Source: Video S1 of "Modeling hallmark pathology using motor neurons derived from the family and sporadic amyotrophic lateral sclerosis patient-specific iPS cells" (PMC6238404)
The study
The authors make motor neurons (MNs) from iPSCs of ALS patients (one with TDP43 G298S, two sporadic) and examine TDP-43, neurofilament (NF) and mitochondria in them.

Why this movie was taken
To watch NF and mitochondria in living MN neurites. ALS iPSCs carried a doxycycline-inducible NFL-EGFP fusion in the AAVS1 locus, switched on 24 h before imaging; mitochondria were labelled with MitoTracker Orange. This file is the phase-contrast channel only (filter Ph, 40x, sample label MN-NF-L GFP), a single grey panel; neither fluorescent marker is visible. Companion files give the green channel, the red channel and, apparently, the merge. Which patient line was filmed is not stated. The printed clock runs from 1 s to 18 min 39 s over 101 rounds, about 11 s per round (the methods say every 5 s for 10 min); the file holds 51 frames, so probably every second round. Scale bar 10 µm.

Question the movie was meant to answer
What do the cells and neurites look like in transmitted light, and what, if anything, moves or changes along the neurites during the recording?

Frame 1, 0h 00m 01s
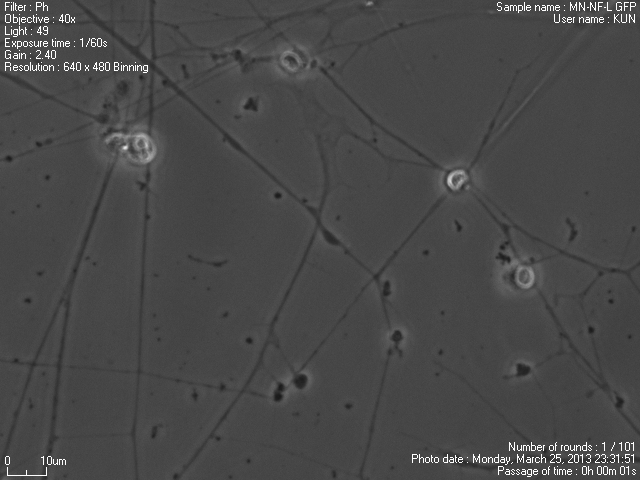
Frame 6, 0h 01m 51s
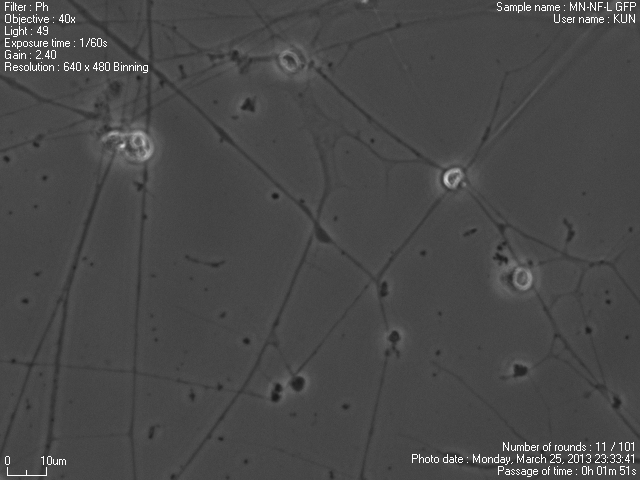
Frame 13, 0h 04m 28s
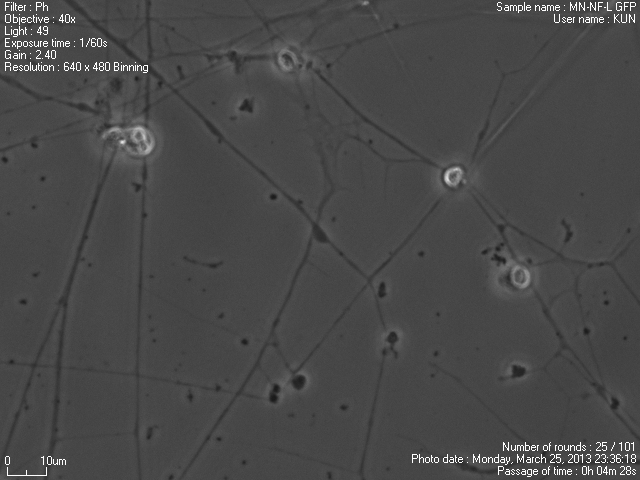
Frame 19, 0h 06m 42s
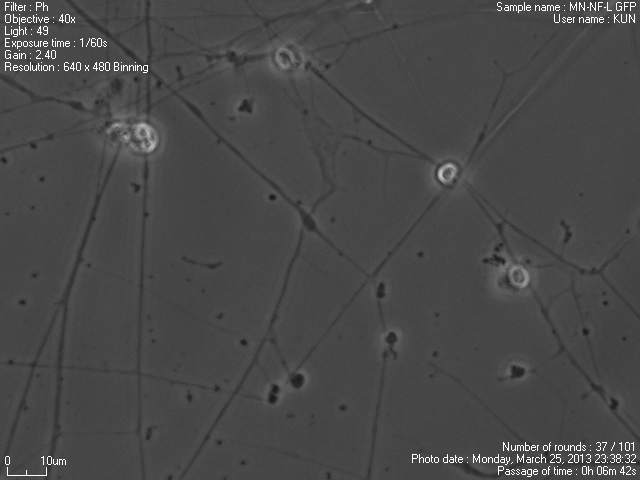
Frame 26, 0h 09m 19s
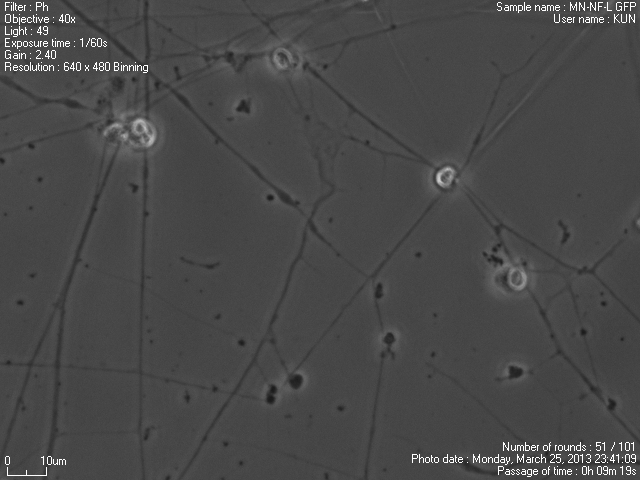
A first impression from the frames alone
Strand beyond the bulb fades from its far end just before the bulb comes free. Seen: a darker segment leaves the far crossing and runs toward the lower swelling at about 0.1 µm/s. The strand left behind becomes much fainter, and the swelling then begins to slide. Inference: a slender tip may have detached and withdrawn into the bulb, removing the anchor that held the stretched axon. Alternatives are a small retrograde cargo, distal thinning, or a focus change. The order of events makes tip release a testable trigger for the larger retraction.

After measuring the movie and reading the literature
Strand beyond a nerve-fibre swelling thins from far end
In one nerve fibre, the thin strand beyond a swelling faded from its far end inwards at about the time the swelling began to slide back, but which came first cannot be told, and a lump of material stays on the strand after the swelling has gone.

First, the limits. This is one event in one strand, with no independent repeat: all four files show the same field. The order of events could not be resolved, and no label shows which cell the strand belongs to.

The neurite ends, as far as NFL-GFP shows, in a bright swelling just beyond a crossing. In phase contrast a slender strand runs on to a second crossing about 15 µm away. The reader saw a dark segment run inward along it, the strand fade, and the swelling then slide.

The segment and the fade are real. After drift correction the segment leaves the far crossing at frames 10-11 and moves inward at about 0.1 µm/s, coming near the swelling by frame 16. Strand contrast falls from about 44 to 16 between frames 13 and 17, far end first. Neighbouring neurites keep their contrast over those frames, so focus does not explain it. The residue stays well above blank paths, and its MitoTracker signal does not change, so a process remains.

The trigger reading is not established. The swelling starts its main slide at about frame 12-13. The far end of the strand starts to fade at frame 12.3, with a range of 7.5-13.4; the chance that it came first is 0.54. The swelling moves before the segment reaches it. Of two slips of the swelling only one had a fade, and of two tracked segments only one left a fade. Release at the far crossing remains possible but untested.

Withdrawal into the swelling finds no support. The segment stops just short while the swelling leaves, and a wedge is seen below the first crossing until the end. The wedge has no detectable GFP and weak red signal. I cannot say that it holds the lost material: the near stretch gains far less contrast than the far stretch loses, the wedge does not grow lastingly, and it may have lain under the swelling from the start. A thin thread joins wedge and swelling for a while.

The strand may be a second neurite or the distal part of the same axon. Blue excitation for 3 s per round could have provoked the retraction, as blue light can; there is no unlit control.

The paper shows the swelling as a neurofilament inclusion (Fig. 5b,c) and reports neither retraction nor the strand. Its 0.204 µm/s is nearly five times my clock-based 0.043 µm/s, possibly from assuming 5 s per stored frame (inference). Stop-and-go axon retraction held by adhesion is known; this is an ordinary variant with one unusual detail.

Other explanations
(1) Tip detaches at the far crossing, withdraws INTO the bulb and frees it (reader), about 12%. For: segment leaves the crossing 1-2 frames before bulb onset; fade starts at the far end. Against: segment halts near s 135 while the bulb leaves; bulb starts before it arrives (the reader's own refuter); earlier slip had no fade; no transfer into the bulb seen. Bare release at the crossing, without withdrawal into the bulb, is compatible with the timing and not tested.
(2) Ordinary retrograde cargo or varicosity traffic plus independent thinning, about 25%. For: an earlier segment on the same route; retrograde streaks in the proximal axon at 0.04-0.05 µm/s; contrast not conserved. Against: inward order of the fade and the lasting loss after the last segment. Mitochondria not clearly the cargo: red/phase correlation 0.29 in the strand, 0.58 in the proximal shaft; a weak contribution is not excluded.
(3) Bulb moves first and pulls or drains the strand, about 10%. For: whole-strand fade most likely begins after the bulb (probability 0.91). Against: fade starts at the far end, not next to the bulb.
(4) Focus, drift or tracing artefact, about 3%: against, steady neighbours and low blank paths.
Upstream cause, compatible with all: light injury. GFP excited 3 s per round at 50%; blue light can retract neurites. No unlit control, so untested.

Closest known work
Nearest opened: PMC7815929 (passages): axons cut by AFM retract under internal tension in bursts, attributed to rupture of adhesion clusters. Same: stop-and-go retraction with adhesion as the proposed brake. Differs: imposed cut; the passages read show no thinning strand beyond a swelling and no NFL label.
PMC6890775 (passages): 473 nm spot on N2a neurite tips causes retraction (56 µm in 10 min in one example), lowered by inhibitors, myosin presumed main driver. Same: neurite retraction under blue light. Differs: focal light, other cells.
PMC5478281 (passages): tension and shaft adhesion set axon zippering; pulls cause unzippering or network collapse. Differs: no thinning strand beyond a bulb in passages read.
Not opened, listing only: PMC3705140 (growth-cone collapse and retraction); PMC10185656 (NF accumulations in ALS iPSC motor neurons).
Left as new: only the detail, in one event, that the strand beyond an NFL-filled bulb fades from the far end at about bulb onset and a GFP-free wedge is left. Searches for trailing remnants, axosomes and tip withdrawal found nothing closer; older retraction-bulb literature is recalled only, not tested.

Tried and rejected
Focus or brightness change: rejected by neighbours, with the left-branch dip at f18-19 noted. Residual strand as tracing floor: rejected. NFL cargo: no detectable GFP in the strand after the glow of the first frames; bleaching and display threshold limit this. Bright mitochondrion: weak correlation, no moving bright spot seen. Claim in my first draft that lost material gathers in the wedge: withdrawn, because contrast does not balance and the wedge has no lasting gain. Claim that bulb clearly leads: narrowed, order unresolved. Kink angle of the far neurite as tension readout: 0-5.5 degrees, noisy, not used. Phase bulb tracking failed after f17, so GFP edge used. Fade fit nearest the dot (f18.9±1.2) too loose.

